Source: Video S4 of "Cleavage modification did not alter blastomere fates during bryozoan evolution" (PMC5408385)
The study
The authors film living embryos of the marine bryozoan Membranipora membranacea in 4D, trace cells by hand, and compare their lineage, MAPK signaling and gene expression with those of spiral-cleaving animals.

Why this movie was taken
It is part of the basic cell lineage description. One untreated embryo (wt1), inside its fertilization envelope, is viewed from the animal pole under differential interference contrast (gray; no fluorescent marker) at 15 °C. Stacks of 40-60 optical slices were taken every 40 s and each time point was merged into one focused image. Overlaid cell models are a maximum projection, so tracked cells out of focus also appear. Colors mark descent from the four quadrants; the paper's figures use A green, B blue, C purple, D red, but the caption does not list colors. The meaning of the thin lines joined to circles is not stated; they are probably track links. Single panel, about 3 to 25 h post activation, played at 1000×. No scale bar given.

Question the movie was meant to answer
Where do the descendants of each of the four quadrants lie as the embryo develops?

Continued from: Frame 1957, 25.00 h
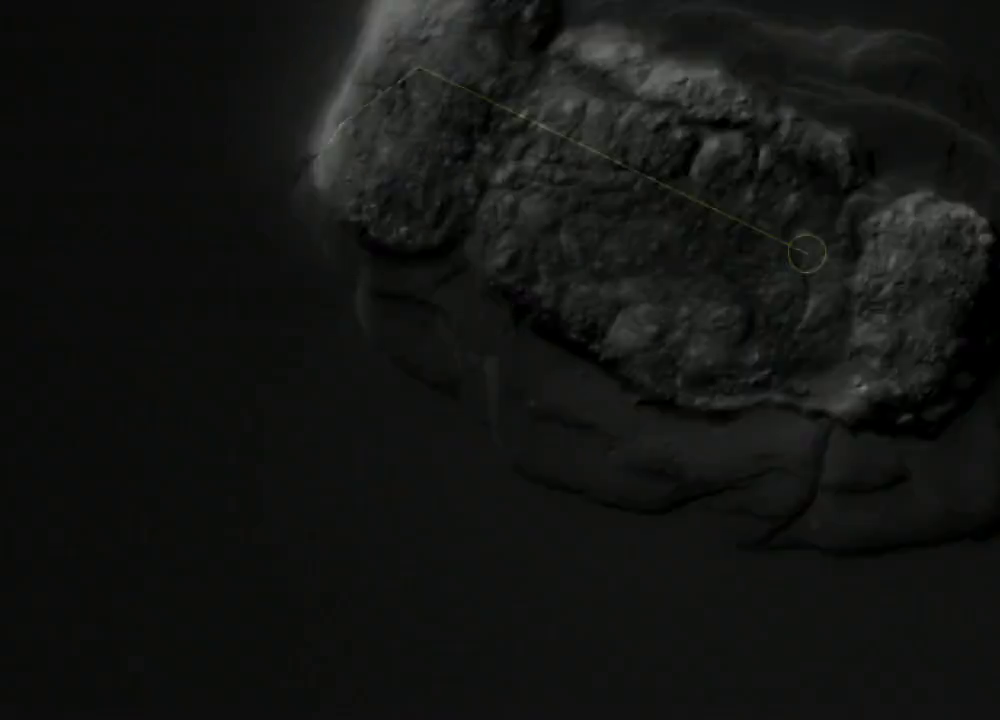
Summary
The embryo builds a layered, biradial body by orienting its divisions, breaks that symmetry in D, then folds and stretches into a two-ended form. Second cleavage (about 3.1 h) sets up four similar quadrants. Third cleavage (about 4.2 h) gives stacked tiers, probably animal over vegetal, and fourth (about 5.2 h) widens the embryo perpendicular to the first cleavage plane without a spiral twist. Later divisions become asynchronous: cells round up, divide and flatten again, probably as cortical tension rises and falls. Near the animal pole one D cell divides at about 12.0 h, some 1.7 h after its counterparts in A, B and C. From about 13 to 18.5 h the margin is subdivided into small cells, most clearly in B. Clefts flank D from about 16.5 h, and between 18.6 and 21 h its region folds and relaxes. From about 21.7 to 24.8 h the body grows roughly a third longer along the B-D line and a quarter narrower, with a lobe at each end. Actomyosin contraction and cell rearrangement are plausible drivers, but neither is visible. Near 25 h embryo and envelope turn abruptly together, perhaps by ciliary beating.

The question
The movie answers this partly. Through cleavage the answer is clear: each quadrant's descendants form a coherent sector in the order A, B, C, D around the animal pole (5.21, 7.96 and 10.26 h). By 18.51 h the sectors persist but interlock. B's tracks occupy a long stretch of rim and much of the central field, A's and C's mostly flank them, and D's lie opposite B's rim. This fits other embryos, where opposite blastomeres form the left and right sides and another forms posterior structures (PMC5104510), so the B-D line is probably anteroposterior. Borders do not stay strict: by 22.48 h the lobe at D's end carries A tracks, and one A cell crosses B's field toward D. A companion recording of this embryo identifies it as the migrating mesodermal cell 4aA1. Tracing then thins until this A track alone remains at 25.00 h, so full larval territories are unresolved. Projection also hides depth, including any vegetal internalization.

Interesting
1. D breaks symmetry by timing before it does so by shape. The delay appears in a second untreated embryo too, so confidence in it is high; its cause is unknown. A signal or inherited factor could slow this cell's cycle. Track nuclei with a histone reporter while blocking candidate signals such as MAPK, or after removing single blastomeres.

2. AB runs slightly ahead of CD from second to fifth cleavage: its tracks split first each time, by minutes. An early cell-cycle difference could precede any visible difference between quadrants. Moderate confidence from one embryo with hand-placed tracks. Time nuclear envelope breakdown in many embryos.

3. Spindle direction seems to depend on position. At fifth cleavage the middle columns divide parallel to the first plane, while the end columns probably divide more steeply. Cell shape or contacts may orient spindles. Moderate confidence, because tilt could mimic this. Image labelled microtubules in 3D, then deform or isolate blastomeres.

4. The D region is set off by clefts, folds and relaxes before the main elongation. Two other untreated embryos form a similar lobe at a comparable stage, which argues against a chance tilt, but contraction and internal pressure remain open. Image membranes and myosin by light-sheet microscopy, then block contractility or cut the tissue locally at about 18.5 h.

